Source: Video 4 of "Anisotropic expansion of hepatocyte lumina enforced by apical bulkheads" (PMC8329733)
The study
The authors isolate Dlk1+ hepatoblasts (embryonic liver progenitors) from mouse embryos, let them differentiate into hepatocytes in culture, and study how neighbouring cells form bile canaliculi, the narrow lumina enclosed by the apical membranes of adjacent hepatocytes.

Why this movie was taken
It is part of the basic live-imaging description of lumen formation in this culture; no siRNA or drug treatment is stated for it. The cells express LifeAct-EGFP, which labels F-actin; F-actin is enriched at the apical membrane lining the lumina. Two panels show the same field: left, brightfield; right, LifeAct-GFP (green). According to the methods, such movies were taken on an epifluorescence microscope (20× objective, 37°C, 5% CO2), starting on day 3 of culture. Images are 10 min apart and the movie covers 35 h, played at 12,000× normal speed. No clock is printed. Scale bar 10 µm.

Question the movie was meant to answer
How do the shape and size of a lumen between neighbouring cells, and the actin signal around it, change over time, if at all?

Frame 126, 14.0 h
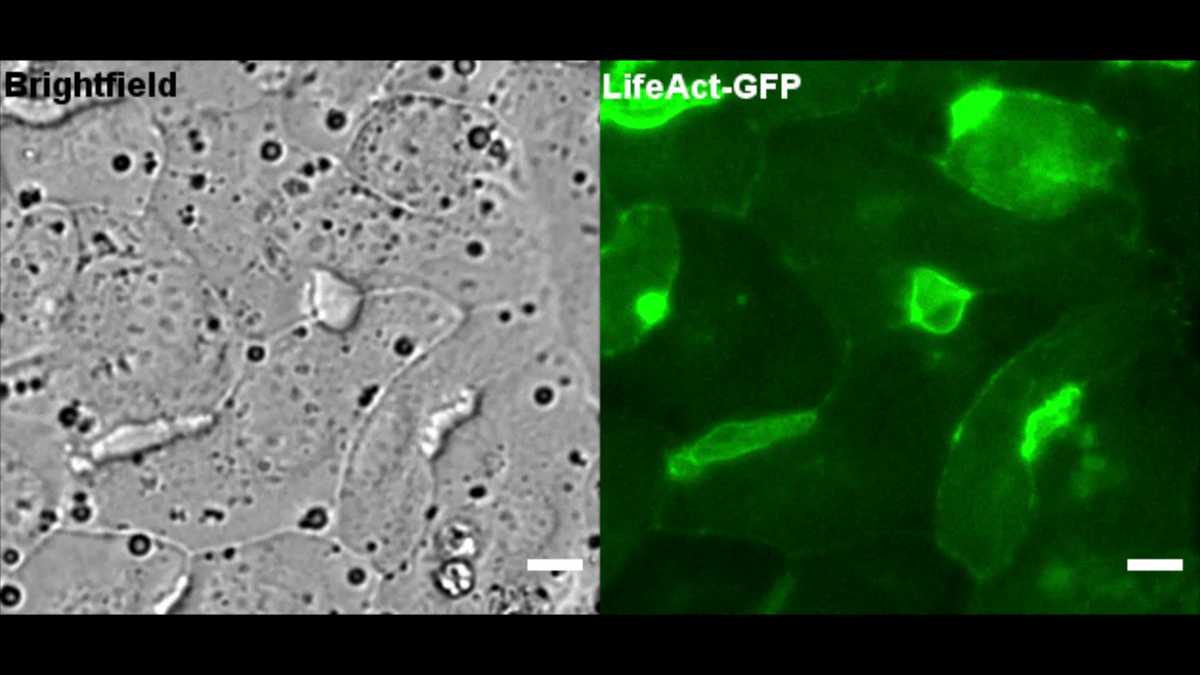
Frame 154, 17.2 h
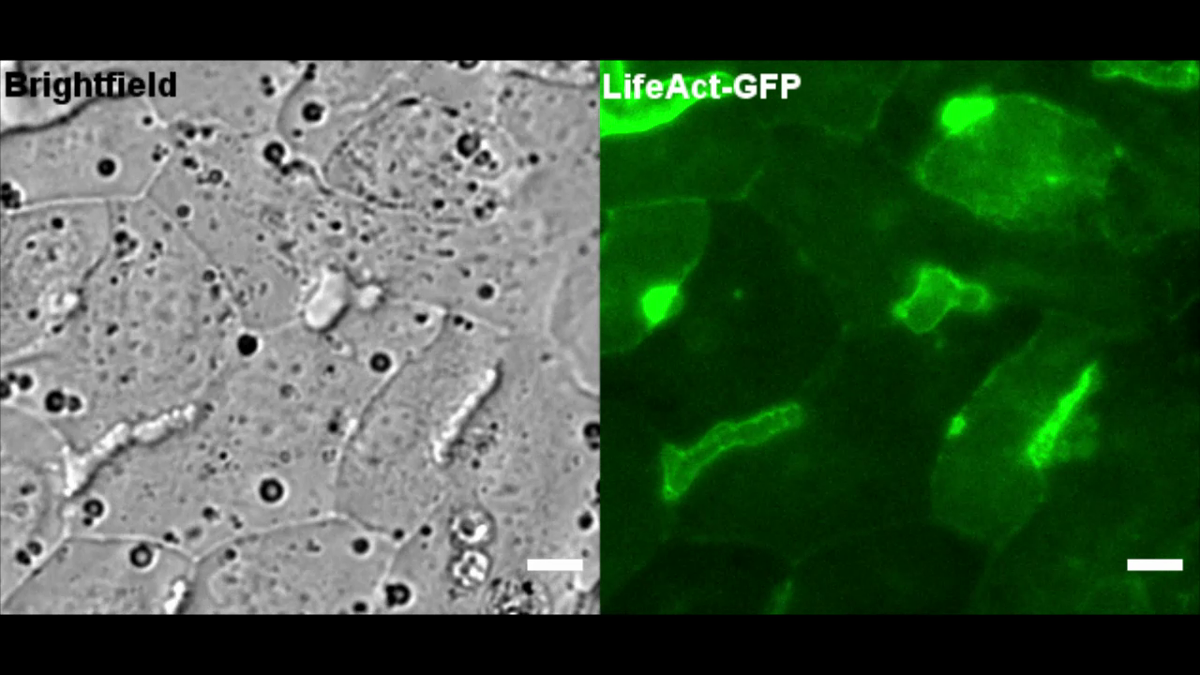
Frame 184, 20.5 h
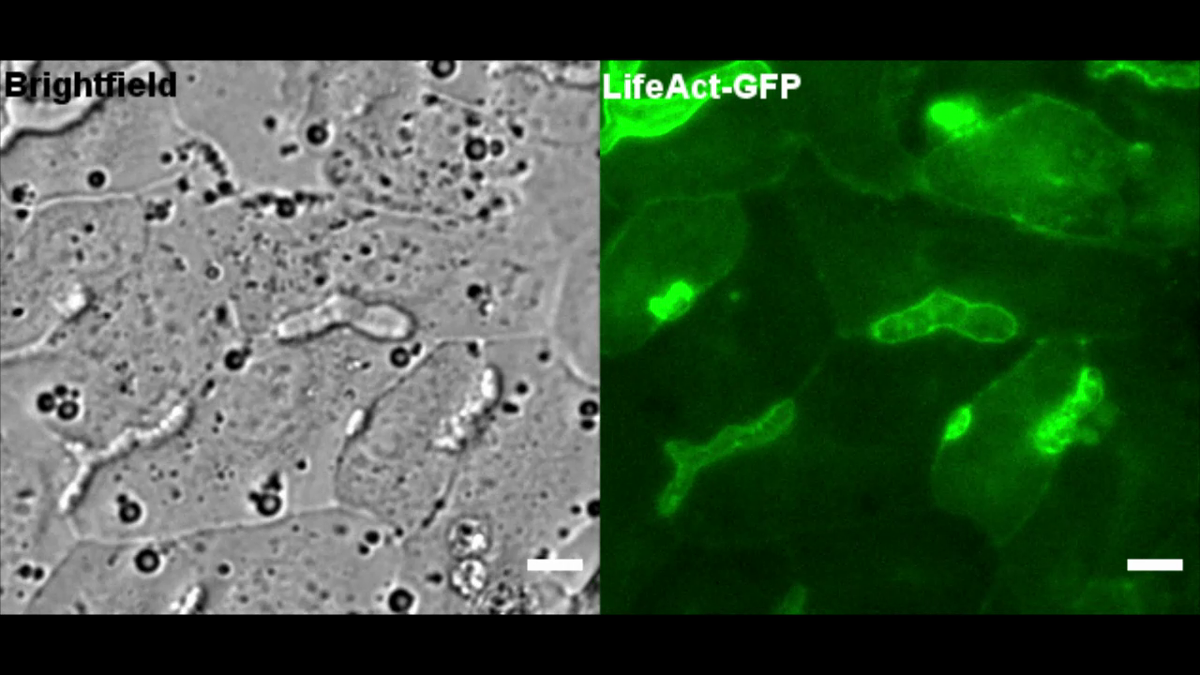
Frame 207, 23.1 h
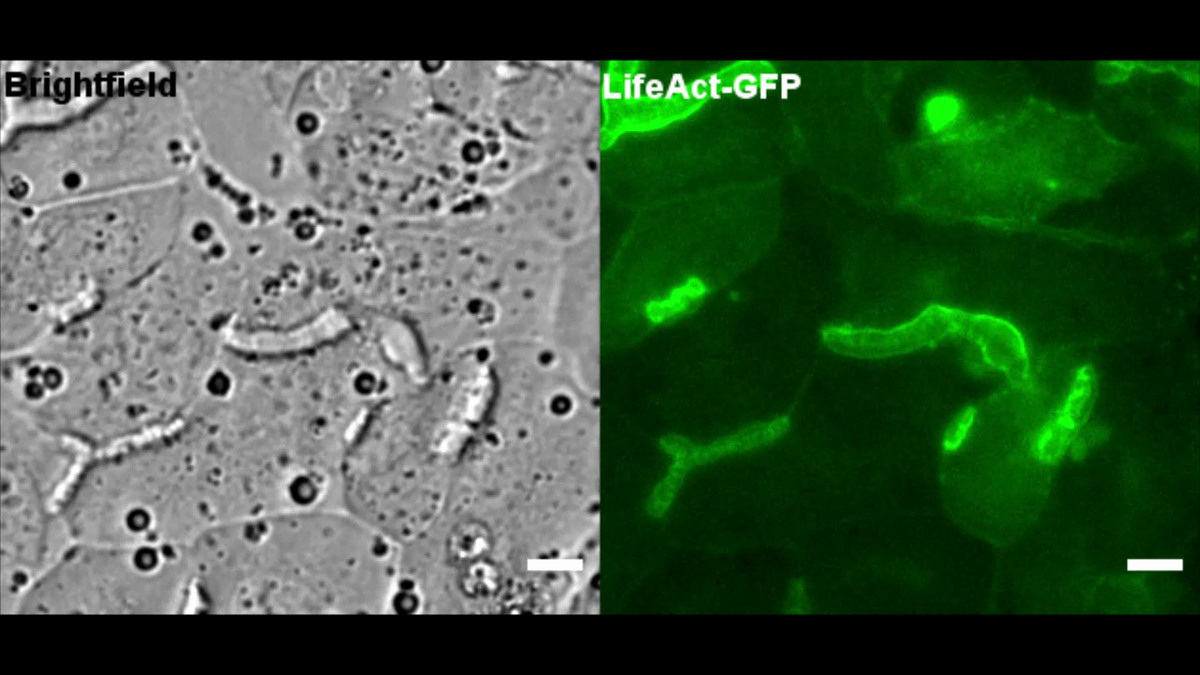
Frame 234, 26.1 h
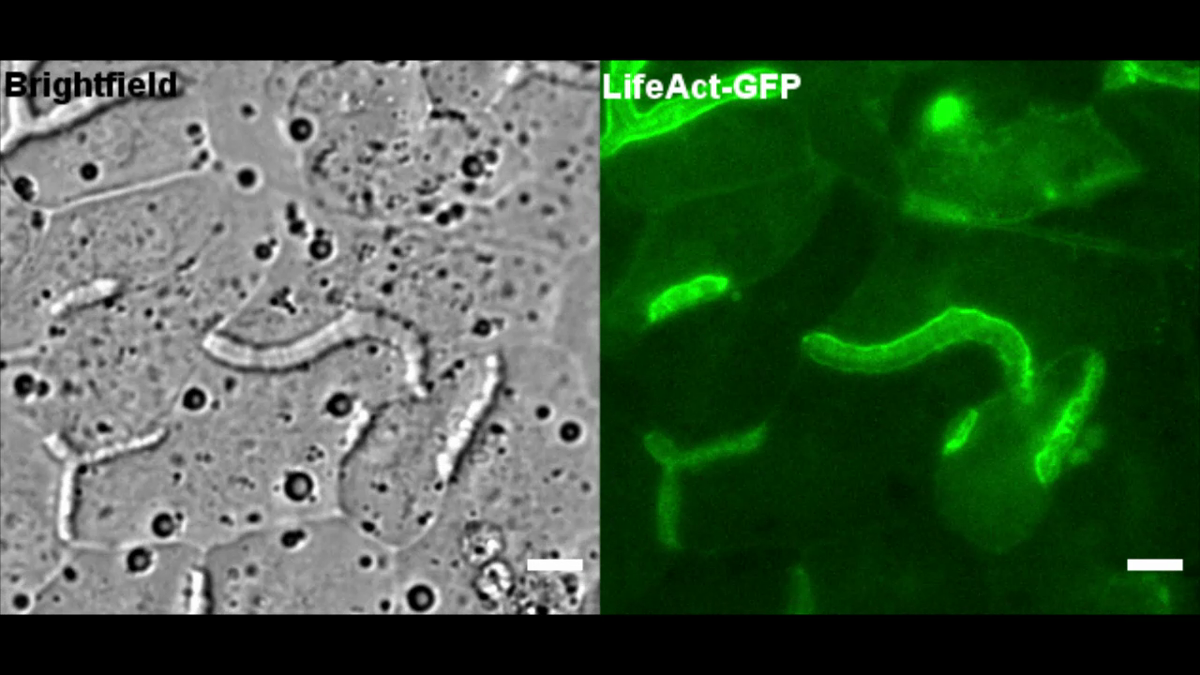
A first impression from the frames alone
A lumen repeatedly expels bare droplets, always on the same side. Seen: refractile droplets of about 4-6 µm appear beside the central lumen at about 12.0, 12.8, 15.1, 16.4, 18.4, 24.8, 27.6, 28.8, 29.6 and 30.6 h. All lie on the lower side, within one neighbour's outline and off the visible borders. Most fade within about an hour and the lumen recovers. The other lumina show no comparable droplets. Known: hepatocyte canaliculi under bile pressure can bud vesicles and collapse. Inference: one cell's apical membrane may have a persistent weak site and serve as the relief valve, so pressure handling could be unequal between cells sharing a lumen. Droplet contents and fate are unseen, and low reporter expression in that cell could hide F-actin around the droplets.

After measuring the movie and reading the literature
A liver-cell lumen sheds droplets into one neighbour
In one cultured bile space, ten episodes were seen in which a droplet of about 3-5 µm appeared inside the same neighbouring cell and dwindled within about an hour; in the five early episodes the space itself clearly shrank at the same moment.

What is missing comes first: there is no luminal tracer, membrane marker, depth information or pressure change in these movies, so what the droplets contain and what drives them is untested.

Hepatocytes in this culture enclose small fluid-filled bile spaces. The first reader saw one such space throw out droplets, always toward one neighbour. With repeated frames removed (209 real images), all 10 listed episodes are there. Droplets measured 3.2-5.0 µm and, in eight measured episodes, lost most of their volume in about half an hour. By eye 11 of 11 lie in the lower cell; an automatic search found no additional droplet on the upper side.

The best evidence that they come from the lumen is the lumen itself. In 5 of 5 early episodes its area fell 9-20% between consecutive images, the five largest drops in that period; a neighbouring lumen never fell more than about 4%. The late five point the same way at one threshold but not reliably at others.

The reader missed an actin signal. Three episodes have a bright flash on the droplet-facing wall at or one image before onset, and one a weaker flash. Flash size exceeds chance for early and late episodes separately, and not in windows before or after. The idea came from the same movie, most episodes lack a strong flash, and three flashes had no droplet. The flash could be contraction, engulfment or repair.

Of five other movies, one shows one case: a lumen in Video 2 replaced by two droplets that fade in 30-40 minutes. Videos 1, 3, 7 and 8 showed none, the last weakly. The repeated same-side pattern rests on one lumen.

The source paper uses the movie to show a round lumen becoming tubular. Passages found do not mention droplets, though Fig. 2c shows one unmarked. Later papers describe the process: bile-acid-treated canaliculi show repeated vesicle budding and collapse, and microinjection makes the apical membrane bleb inward.

I read this as inward budding of luminal fluid into one hepatocyte, a case of a known kind without a stated stimulus. What remains new is the same-cell repetition, the flash timing and the overlap of early episodes with the change to a tube, all in one lumen. A weak wall, pressure relief and a role in reshaping are inference; cell geometry could equally set the side. Tracer, membrane marker and imaging every 30 s or faster would decide.

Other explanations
1) Actin-driven gulp (macropinocytosis-like) by the lower cell. For: flash at or before onset, shrinking vesicle. Against: 6 of 10 episodes lack a high flash at 10-min sampling. About 0.15; not separable here from budding with contractile scission.

2) A bleb still joined to the lumen that empties back. For: u76-80 droplet touches the lumen and shrinks as it widens. Against: visible gap while shrinking at u90-96 and u109-113. Possible for some episodes.

3) Drifting lipid droplets or debris. Against: those are dark or long-lived, and onset coincides with lumen shrinkage. Less than 0.03.

4) Objects above or below the cells. Not excluded without a z-stack; lumen shrinkage argues against. About 0.07.

5) Focus, repeat-frame or lamp artefact. Excluded: repeats removed, panel median constant, left lumen unchanged.

6) Side set by geometry (concave bend, more cytoplasm) rather than a weak wall. Not excluded. About 0.4.

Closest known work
Nearest, opened: PMC10481669 (EMBO Rep 2023). DCA-treated primary hepatocyte canaliculi perform 'repeated cycles of swelling, vesicle budding and collapsing'. Same: repeated budding and collapse. Differs: bile-acid treatment, primary hepatocytes; the passages read give no actin flash and no one-cell side. Its movies were not seen, and its untreated canaliculi are described only as dynamic.

PMC9930133 (opened; JCB 2023): fluid microinjection makes the apical membrane bleb into the cytoplasm after about 20% dilation, citing Gupta 2017 for cortex rupture in cholestasis. Differs: acute injection.

Gupta 2017, J Hepatol (not opened, known through these): actomyosin contraction and bile-regurgitative vesicles; may already hold the actin sequence.

PMC4867683 (abstract only): spontaneous canalicular contractions. PMC9944300 (abstract only): inverse-bleb model.

Left as new: a spontaneous series with no stated treatment, 11 of 11 into one cell, with flash timing, in one lumen.

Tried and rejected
First lumen tracker locked onto a neighbouring cell, replaced by fixed windows. Blob detection in Video 2 was too noisy to size droplets. Late area drops depend on threshold. Bright blobs in Videos 7 and 8 persist or are too crowded to count. Volume balance cannot be closed without lumen height. Whether droplets carry F-actin ('bare') was not quantified. Searches on macropinocytosis and regurgitative vesicles gave nothing closer.

